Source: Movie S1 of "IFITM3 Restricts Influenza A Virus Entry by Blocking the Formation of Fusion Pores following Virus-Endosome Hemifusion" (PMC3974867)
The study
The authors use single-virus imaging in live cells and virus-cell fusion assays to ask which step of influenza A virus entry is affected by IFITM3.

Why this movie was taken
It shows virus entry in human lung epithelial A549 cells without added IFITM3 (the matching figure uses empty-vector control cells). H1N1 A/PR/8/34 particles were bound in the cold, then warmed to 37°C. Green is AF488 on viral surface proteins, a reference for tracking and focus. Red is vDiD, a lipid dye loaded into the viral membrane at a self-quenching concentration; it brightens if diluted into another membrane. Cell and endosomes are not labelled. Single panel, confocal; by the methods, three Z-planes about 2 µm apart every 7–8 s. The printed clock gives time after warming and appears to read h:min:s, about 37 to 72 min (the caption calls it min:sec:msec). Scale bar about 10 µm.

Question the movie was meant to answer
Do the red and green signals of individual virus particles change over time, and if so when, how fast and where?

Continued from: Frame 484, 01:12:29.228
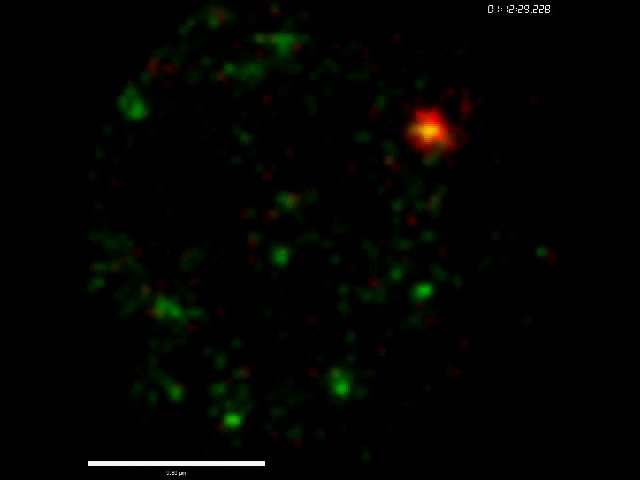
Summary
Influenza virus is normally endocytosed. As the endosome acidifies, haemagglutinin refolds and draws the viral and endosomal membranes together. Lipids mix first (hemifusion), and a pore must then open to release the genome. Here vDiD dequenching reports lipid mixing, while AF488 marks the viral surface proteins.

From 37 to about 55 min, the cell shuttles one large virus-containing structure, probably an endosome holding several particles, through its outer cytoplasm, including a 4 µm run in 9 s at 41.5 min. Its virus is AF488-dominated at first. vDiD is level until about 44 min, doubles slowly by 52 min, then climbs steeply between about 55 and 57.5 min to six times its early level as it spreads beyond the AF488. It stays at six to seven times until the end at 72.5 min, around a compact AF488 core, so the virus remains lipid-mixed for over 16 min. Transport continues, with runs out and back at about 0.3 µm/s around 69-70 min. Several other viruses, including a well-followed marginal neighbour, stay vDiD-poor.

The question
Yes, for one virus structure. Its vDiD gains slowly from about 44-48 min, passes half of its rise near 55 min and flattens by 57.5-59 min, in the outer cytoplasm near the cell margin. The vDiD-bright zone widens from about 0.9 to 1.9 µm at half height, while the AF488 core stays at 1.1-1.2 µm. AF488 fluctuates without a matching change; it is about a third dimmer in the last two minutes, as in an earlier dip that recovered. The marginal virus keeps its AF488 and shows almost no vDiD for 35 min, so bleaching or a general signal change cannot explain the rise. An interior virus carries weak vDiD in about a third of views after 59 min, against a tenth before, but its AF488 also strengthens, so better focus may be enough.

The movie answers the question partly. It is one event in one cell, its onset is gradual, and neither pore opening nor an IFITM3 effect can be judged. The study's companion movie of an IFITM3-expressing cell shows a similar several-fold rise over about three minutes, which fits lipid mixing not needing IFITM3 to be absent; later work reports that IFITM3 endosomes permit lipid mixing but slow it (PMC6347298).

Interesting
1. The endosome makes repeated runs and reversals of several micrometres, before and after mixing, yet ends only about 1 µm from where it began and stays within some 3 µm of the apparent cell edge. Lipid mixing therefore needed no lasting inward transport. A signal-free zone that may be nucleus lies a few micrometres further in, so the site could still be close to the nucleus. Confidence is high for the motion but moderate for opposing motors. Labelled microtubules and nuclei, with dynein or kinesin inhibition, would test this.

2. vDiD rises in a slow phase and then a fast one. The slow gain could be a restricted lipid connection, one particle of a cluster releasing first, or slow dye leakage. Two-phase dequenching has been seen for influenza in these cells (PMC6347298). Confidence is high for the pattern and low for its cause. Faster imaging of structures shown to hold a single virion would separate these.

3. The AF488 core stays compact for over 16 min inside a vDiD halo. Glycoproteins may be held by the viral matrix layer, fusion may have stalled at hemifusion, or unfused particles may share the endosome. Confidence is high for the pattern and low for its cause. A viral content marker, or electron microscopy of the same endosome, could separate these.

4. The marginal virus stays vDiD-poor throughout while its neighbour mixes lipids. It might be in a less acidic endosome, still at the surface, or poorly loaded with vDiD. Confidence is moderate. A pH-sensitive viral label and endosome markers would test the first two; detergent dequenching at the end would check loading.

